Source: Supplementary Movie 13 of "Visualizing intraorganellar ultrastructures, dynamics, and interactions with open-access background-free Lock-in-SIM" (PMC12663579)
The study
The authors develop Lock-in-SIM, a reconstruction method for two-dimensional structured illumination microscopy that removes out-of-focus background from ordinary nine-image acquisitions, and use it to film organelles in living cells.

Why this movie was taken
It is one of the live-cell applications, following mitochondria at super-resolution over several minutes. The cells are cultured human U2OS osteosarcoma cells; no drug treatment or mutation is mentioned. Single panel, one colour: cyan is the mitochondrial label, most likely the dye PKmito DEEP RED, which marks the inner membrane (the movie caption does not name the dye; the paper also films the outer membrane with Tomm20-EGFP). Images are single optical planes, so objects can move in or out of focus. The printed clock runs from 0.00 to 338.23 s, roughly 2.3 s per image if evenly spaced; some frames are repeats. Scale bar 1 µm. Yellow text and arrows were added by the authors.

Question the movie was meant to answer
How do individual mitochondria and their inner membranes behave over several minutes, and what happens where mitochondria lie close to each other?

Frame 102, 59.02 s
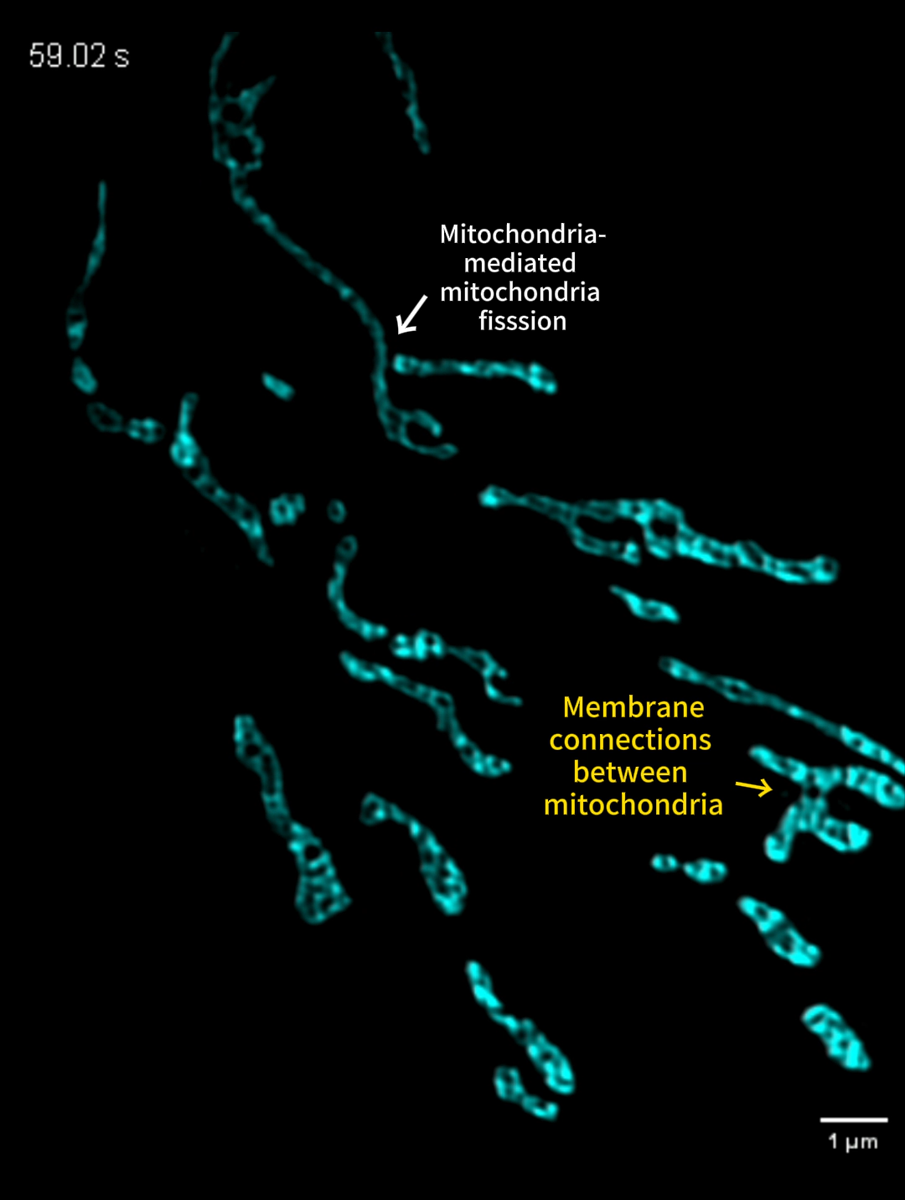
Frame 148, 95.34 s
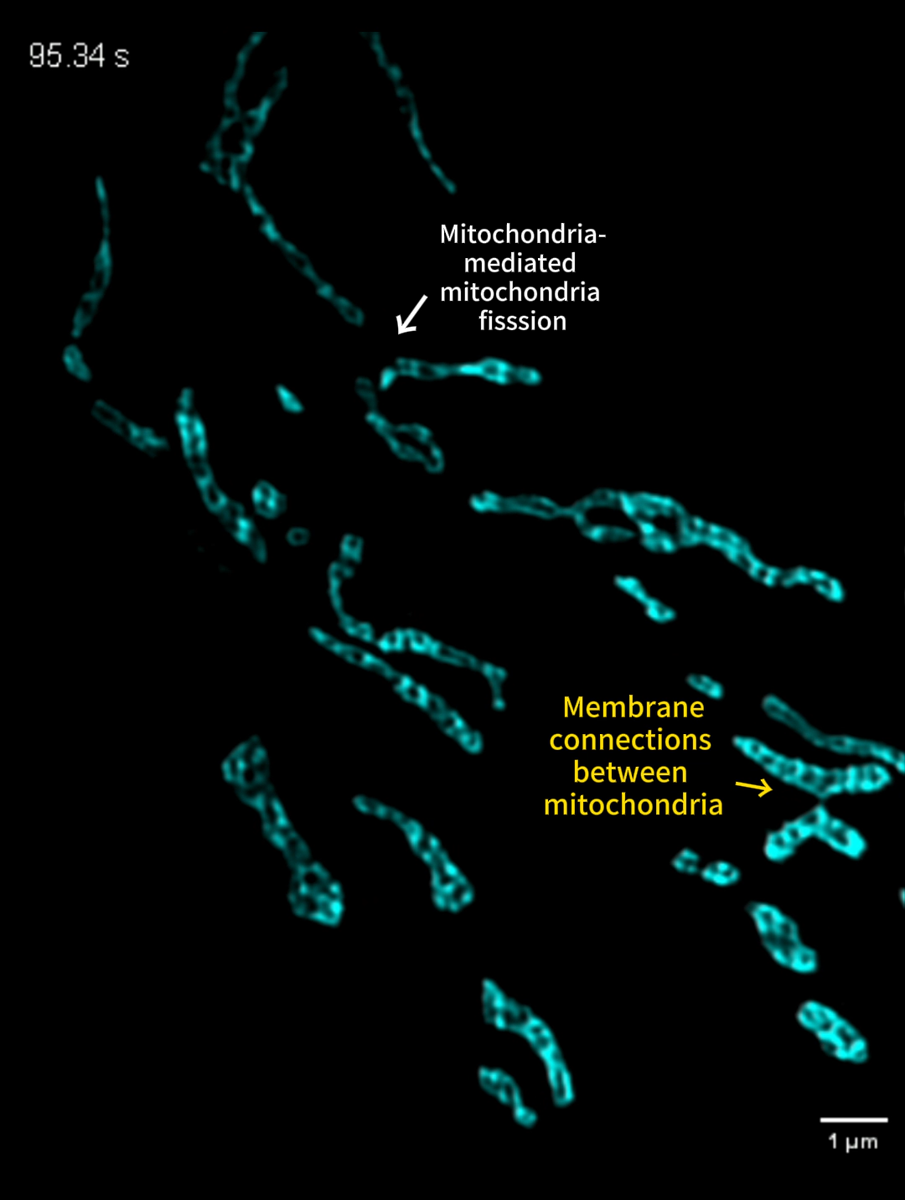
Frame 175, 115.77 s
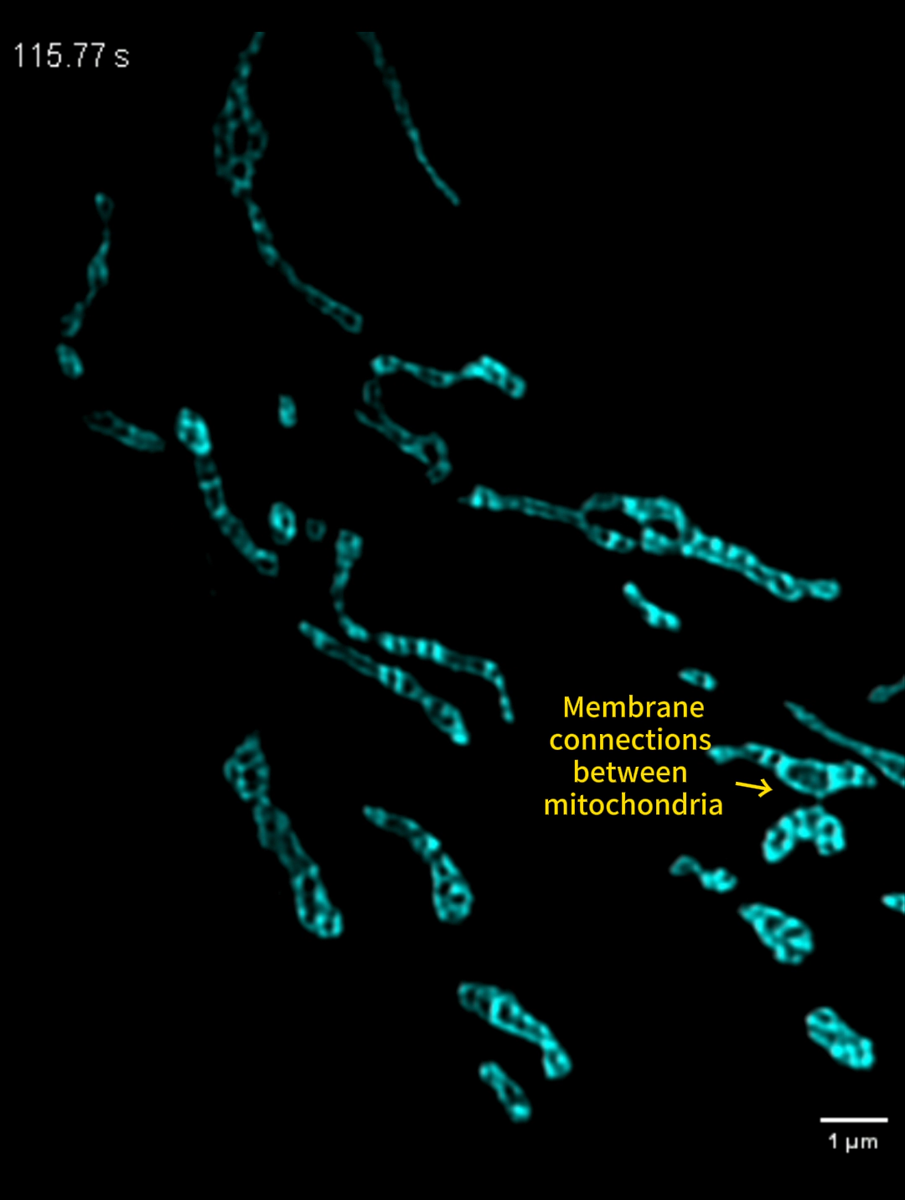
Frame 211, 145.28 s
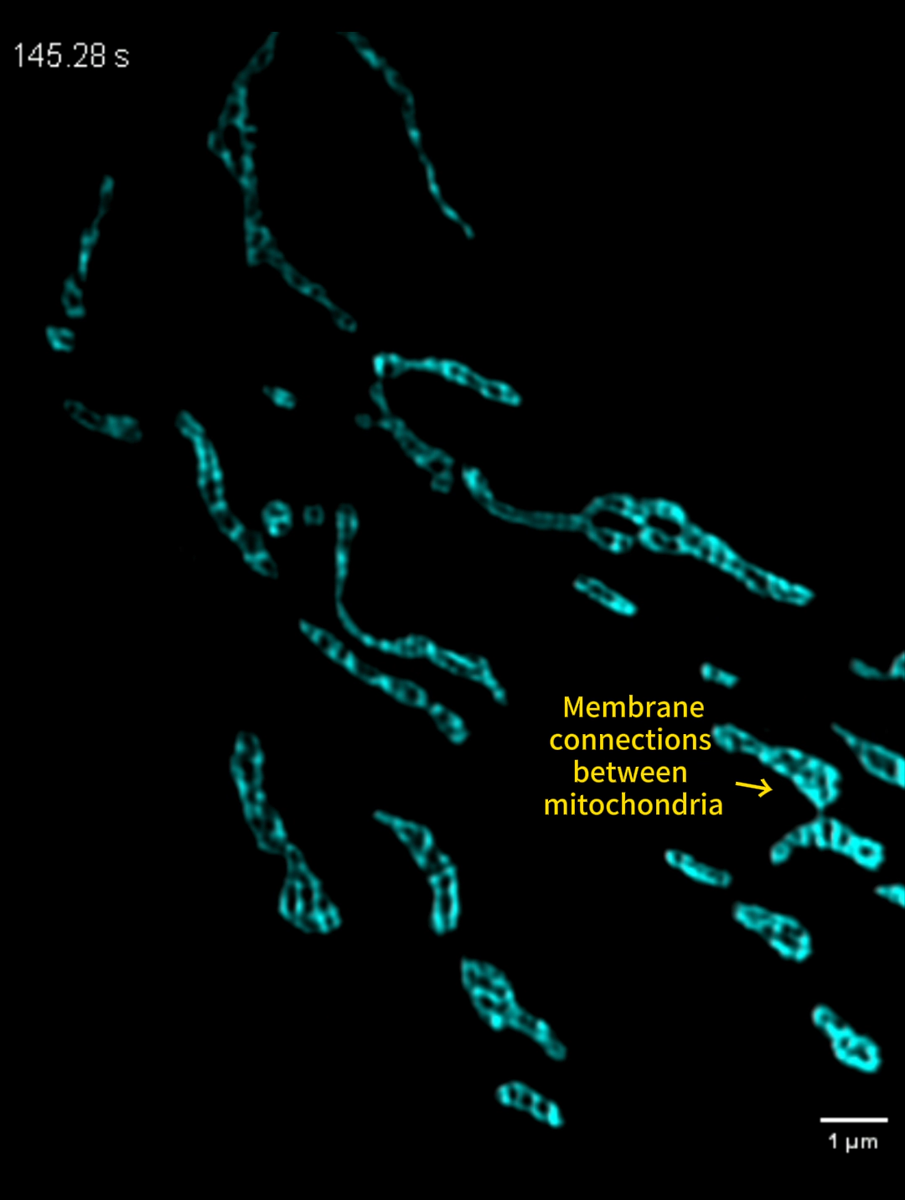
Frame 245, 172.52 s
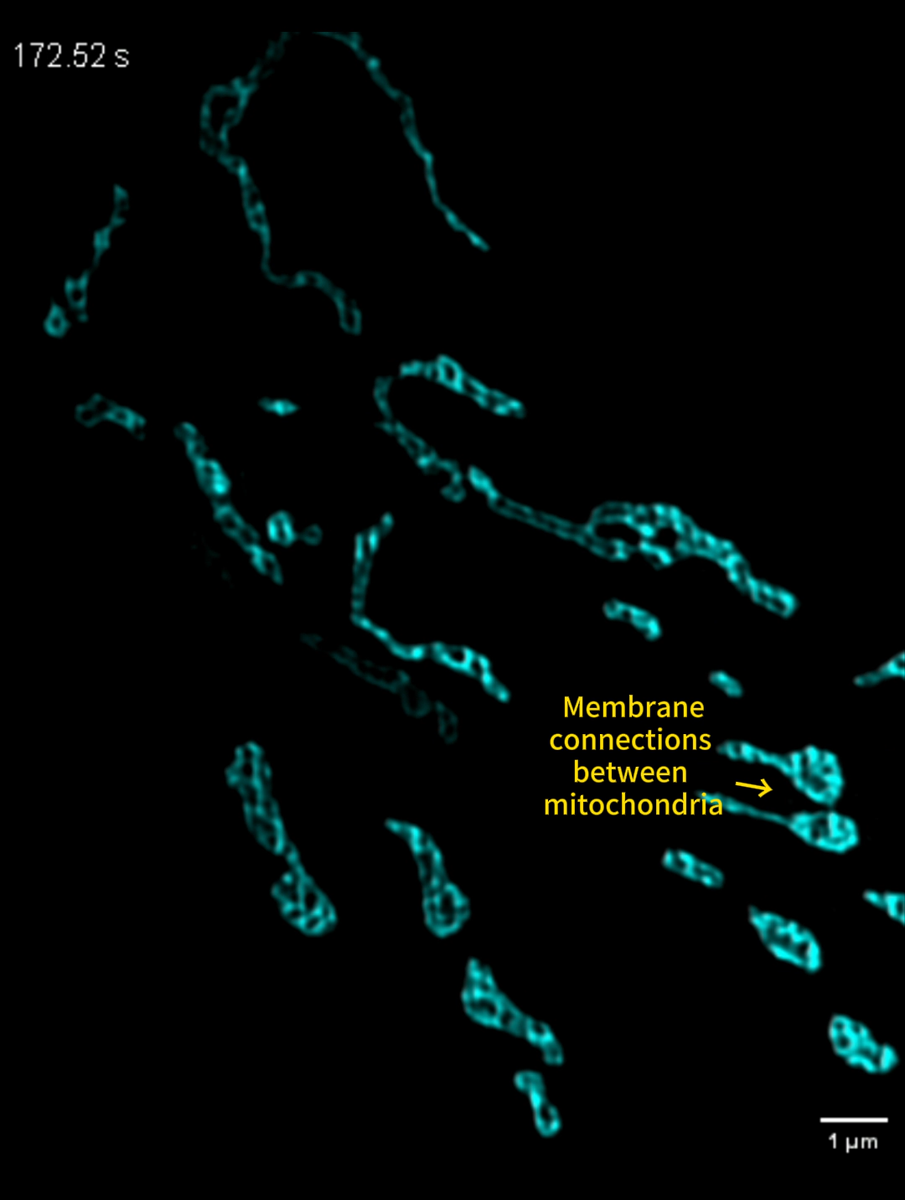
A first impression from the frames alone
A contact-cut-join-recut sequence appears to hand a piece of one mitochondrion to another, and the cut partners end up in one organelle. Seen: the rod tip meets the thread by 59 s and the thread is broken nearby by 70 s. The same rod tip later joins the side of the daughter (one outline from about 243 s). The composite divides at a new place by 295 s, leaving part of the daughter's stem on the rod, and from about 322 s the original thread meets the remaining arm. Established: fission and fusion exchange contents, and fission is often ER/DRP1 dependent. Inference: the neighbour's tip may mark a site competent for both cutting and joining, so the net result is a rearranged network and not a sorted daughter. Contact without fusion is not excluded.

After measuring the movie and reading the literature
Mitochondrion near a cut later joins the pieces
In two of two cuts followed in one group of three mitochondria, a neighbour whose tip lay beside the cut later became continuous, or nearly so, with one of the pieces, which looks like swapping segments, although true membrane fusion was not tested.

Mitochondria constantly divide and fuse. The authors present this event as one mitochondrion helping to cut another. The first reader noticed the aftermath: the helper seems to join the cut-off piece, and the joined body is cut elsewhere.

The key limit comes first. No label here reports mixing of contents or the outer membrane, and the image is one plane. My connection score rises at the join, but a pair that the authors mark as separate yet connected scores higher (median 70). Fusion is therefore inferred.

The order of events is seen. The rod touches the thread from about 54 s; the thread parts near 70 s, about 0.25 µm from the rod. The rod-daughter score was zero before contact, almost vanished at 150-186 s, and held at 35 during 250-293 s against 23.5 within the intact thread. A Y-shaped body forms, and the daughter's old tip shrinks away. At 295 s the stem breaks lower down, its upper part staying on the rod. That is the best evidence in this movie against simple overlap.

The reader missed a second round: the thread's new tip lay within about half a micrometre of the second cut, then met the stub from 322 s. So in 2 of 2 cuts in this trio the neighbouring tip later met a product, the last for only 16 s.

Movie 14 labels the outer membrane. Before one arm is released, the path from the visiting mitochondrion into the other arm crosses no strong wall in 3 of 3 frames that could be judged (18-25, against 68-75 into a separate ring). Afterwards 2 of 3 frames agree and one does not. The authors' scheme draws three separate products. Their Supplementary Fig. 32c also marks fission and fusion side by side, so such exchange is partly displayed in print; Fig. 34f shows the present event without comment on joining. Fig. 34c ends with no join. Overall 4 of 5 readable sequences end in a join, all chosen examples.

Ordinary biology may suffice: fission then fusion is a common pair, the machineries share sites, and fresh tips may fuse readily. One other close tip did not join, which is too few to show a special tip.

Untested: cause, Drp1 or ER involvement here, transfer of contents, and frequency. The useful step is to re-score the paper's 14 such fissions for later joining against nearby tips not at the cut.

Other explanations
1. Independent common events in a crowded area. For: tips are usual fusion sites, rod and daughter stayed neighbours, their link was near zero at 150-186 s, and fresh tips may have a raised chance to fuse. Against: 4 of 5 readable sequences end in a join, but selected. About 40%.
2. Overlap or tight connection without fusion. For: single plane, and a marked, apparently unfused pair in this same movie holds a stronger signal (median 70) for over 2 min of measurement and is shown throughout by the authors. Against: division leaving the stem on the rod; no prong-and-Y remodelling in a mere overlap. About 30% for 252 s, about 50% for the last thread-stub join.
3. Authors' Drp1-transfer MMF explains the cut alone. Compatible, untested here (no Drp1 label); does not cover the joining.
4. Mechanical pulling on the thread, which recoils after the cut. Not excluded.
5. File or display artefact: repeated frames exist, but each key step spans several distinct images. <5%.

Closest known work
Nearest: PMC3359327 (opened, passages). Fission followed by fusion was the commonest pair in HeLa (0.41), with an example of a split mitochondrion re-fusing together with another. Same: cut then join with a third party. Different: 15 s intervals, and the neighbour touching the cut was not followed.
PMC9725753 (opened, passages): fission and fusion proteins share ER-linked sites; 63 of 85 control fusions tip-to-middle. Possible mechanism; no swap in passages read.
PMC10052876 (opened, passages): SLC25A46 at tips and branch points and at fission and fusion sites.
PMC3486901 (opened, passages): tip-to-side model; recently divided tips may fuse more readily.
PMC7147108: not in the collection, untested.
Left as new: only the tracking of a contacting neighbour through cut, join and second cut, and the reading that some MMF examples end as swaps.

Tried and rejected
Connection score as proof of fusion: rejected, the marked unfused pair scores higher, median 70. Dye mixing: rejected, ratios changed before the join and in the thread too. Exact coincidence of cut and contact: rejected. 'Any near tip joins': one neighbouring tip within about 0.1-0.35 µm of the daughter's end made no lasting join, score ≤6 in 15 of 16 sampled images and 18 in one (some gap seeds unreliable); a single control, so no special tip is shown. The Movie 14 path test has one contrary frame, one undecided and two failed.

